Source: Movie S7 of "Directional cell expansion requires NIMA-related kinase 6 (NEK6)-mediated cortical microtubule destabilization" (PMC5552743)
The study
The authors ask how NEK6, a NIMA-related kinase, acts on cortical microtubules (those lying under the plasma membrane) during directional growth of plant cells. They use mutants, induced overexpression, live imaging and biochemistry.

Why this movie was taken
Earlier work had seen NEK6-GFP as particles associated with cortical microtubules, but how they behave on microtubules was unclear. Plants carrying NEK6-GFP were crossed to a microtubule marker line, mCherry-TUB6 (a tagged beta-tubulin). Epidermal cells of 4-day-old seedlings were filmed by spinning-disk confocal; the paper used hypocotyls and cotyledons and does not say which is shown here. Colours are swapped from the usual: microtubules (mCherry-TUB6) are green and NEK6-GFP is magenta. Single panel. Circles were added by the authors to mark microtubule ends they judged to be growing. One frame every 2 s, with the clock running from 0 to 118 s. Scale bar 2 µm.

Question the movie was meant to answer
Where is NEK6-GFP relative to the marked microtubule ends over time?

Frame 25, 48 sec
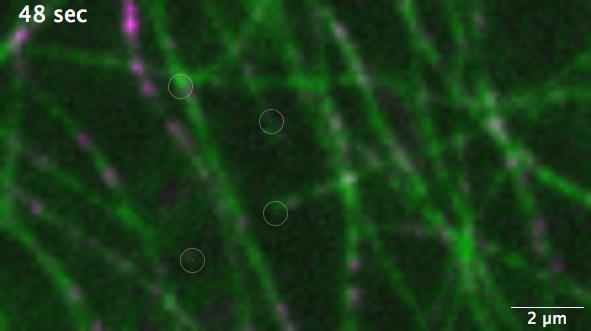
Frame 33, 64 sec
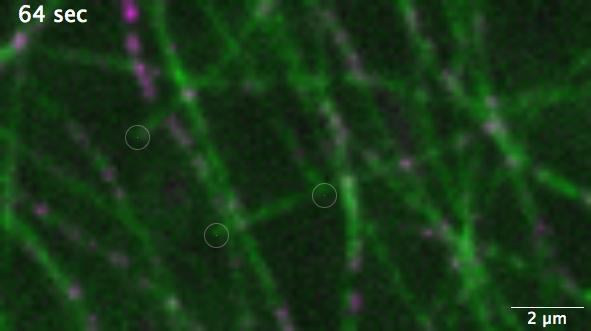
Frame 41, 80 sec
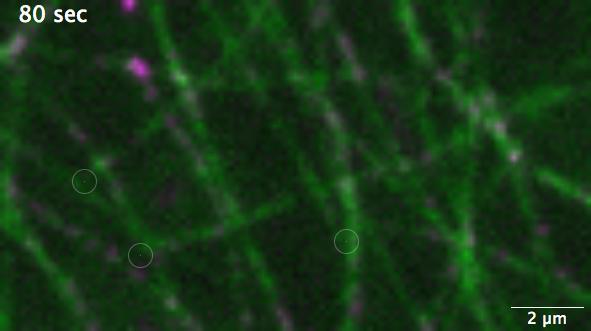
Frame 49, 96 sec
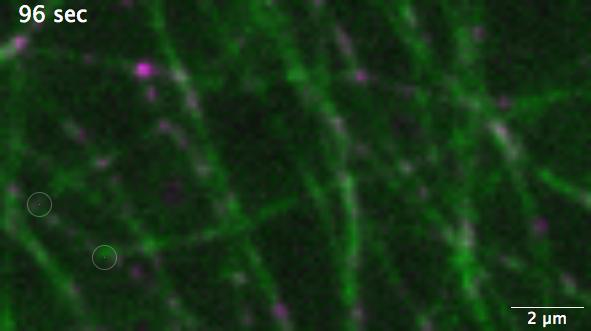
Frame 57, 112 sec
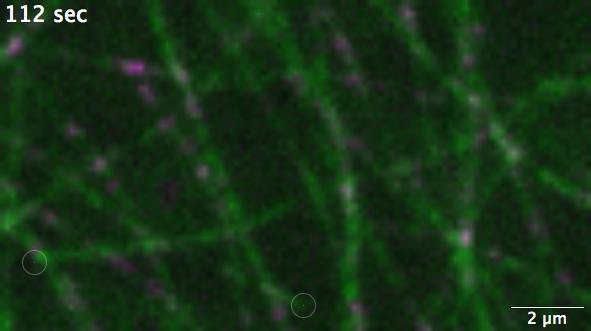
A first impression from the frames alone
A slowly opening gap keeps NEK6-GFP on both retreating edges, and one edge stops at a crossing. Frames: a gap opens at about 60-64 s. Its edges draw back at roughly 1 and 2 µm/min, both carrying NEK6, until the lower one halts at about 84 s at the crossing microtubule and becomes a compact bright particle. Established: fast plus-end shrinkage is usually far quicker, and plant minus ends can shorten slowly. Inference: if polymer loss drives this, NEK6 collects at both a plus and a minus end, so it may read slow disassembly or an altered lattice rather than end polarity. The crossing may act as a stop. Sliding of NEK6 on intact polymer is the main alternative, because tubulin here is dim.

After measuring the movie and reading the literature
Two slow microtubule ends pass, opening a gap
In one event, what looks like a microtubule splitting open is probably two overlapping microtubules slowly shrinking away from each other with the kinase NEK6 on both retreating ends, and the apparent stop at a crossing is a hold of the NEK6 signal there rather than a proven stop of the microtubule.

The reader saw a NEK6-coated microtubule develop a gap whose edges draw apart slowly, both carrying NEK6, until one stops at a crossing. One such event is present. The gap opens at 64 s; its edges retreat at 1.05 ± 0.04 and 2.23 ± 0.11 µm/min, and the lower NEK6 edge then stays at the crossing for 34 s. Tubulin falls to background behind both edges, far beyond the fading of a neighbour, so polymer is lost.

The polarity and number of microtubules cannot be tested in this movie: there is no end marker and single filaments are not resolved. Following the kymograph back in time nevertheless changes the likely reading. Two NEK6 peaks, at 0.28 and 1.14 µm at 20 s, meet at 0.67 µm near 44-48 s and then separate, and the upper track keeps nearly the same speed before and after the gap appears. Tubulin is better described by two successive losses at 5 of 8 positions, the first progressing up the track and the second down, whereas a neighbour shows no such pattern. I therefore infer two overlapping microtubules whose facing ends shrink past each other (about 0.65). Against this, only one of the five preferences is strong, three positions prefer a single loss, one tubulin step lags its NEK6 peak by about 10 s, and a global fit does not exclude one broken filament.

No new plus end is then needed. Both speeds sit near the paper's minus-end class (1.4 ± 0.6) and far from its plus ends (16.8 ± 4.7 µm/min). Whether NEK6 reads slow disassembly rather than polarity remains untested. The paper already reports NEK6 on slow and fast, plus and minus, shrinking ends, and moss CLoG1 behaves alike.

The stop is weaker than it looks. NEK6 sat at the crossing from the start, gained signal as the edge arrived, then lay along the crossing microtubule. Tubulin just beyond the crossing is steady until about 100 s and then drops from 13.6 to 3.7 while the distal track persists, so loss probably resumed after a brief pause. In Movie S6 all three marked minus ends are slow; one held about 12 s at a junction and moved on, another slowed with no evident crossing. NEK6 at intersections and its transfer between microtubules are stated in the source paper.

What is left as new is small: the overlap geometry and a possible short pause with NEK6 handover, each seen once.

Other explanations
1) One microtubule severed or broken, with new plus and minus ends. For: global fit does not exclude it, 3 of 8 positions fit one step better. Against: NEK6 track moving 40 s before the gap, ordered two-step loss, no edge near 16.8 µm/min. Probability 0.2.
2) NEK6 sliding or unbinding on intact polymer. Against: tubulin falls to background behind both edges. 0.04.
3) Focus change, lift-off or bleaching. Against: neighbour stays visible, losses move progressively in opposite directions. 0.06.
4) A static bright segment or other bundle arrangement (more than two microtubules). Not resolvable; 0.05.
5) Within the two-end reading, one or both may be slow plus ends, so NEK6 may read slow disassembly; untested, about 0.25. 
6) A crossing that physically halts depolymerisation. For: NEK6 edge fixed for 34 s. Against: NEK6 was there beforehand, tubulin beyond it is lost after 100 s, S6 end A moved on after about 12 s, S6 end C slowed with no evident crossing. Permanent stop 0.05; brief pause 0.3.

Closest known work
PMC5552743 (source, opened in passages): same protein; slow and fast shrinking ends, minus and plus, intersections and transfer all reported. Not shown: this event. 
PMC5944918 (moss CLoG1, opened in passages): a protein on both slow (1.7 ± 0.6 µm/min) and fast (7.9 ± 2.9) depolymerising ends, including both ends of one microtubule, never on growing ends. Differs in protein and organism; no crossing hold in the passages read.
PMC10980340, PMC10756542 (SPIRAL2 at plant minus ends): search results only, not opened. 
Left as new: only the overlap geometry, and a possible brief pause with NEK6 handover at a crossing, each in one event.

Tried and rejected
Global tubulin fit, two filaments v one broken: not decisive. Two-step v one-step tubulin loss by position: 5 of 8 favour two steps, only 1 strongly; neighbour control negative. First lower-edge slope (0.39 ± 0.69) was spoilt by a transient dip at 56-62 s and refitted from 64 s. The ridge follower for the down-going band jumped tracks at the intersection, so its pre-gap speed (0.85 ± 0.30) is not used; peaks were listed per frame pair instead. A second-spot tracker locked on to the crossing particle and was not used. S6 kymographs are crossed by drawn squares, so positions there are approximate. Strong bleed-through: not supported, weak bleed not excluded.

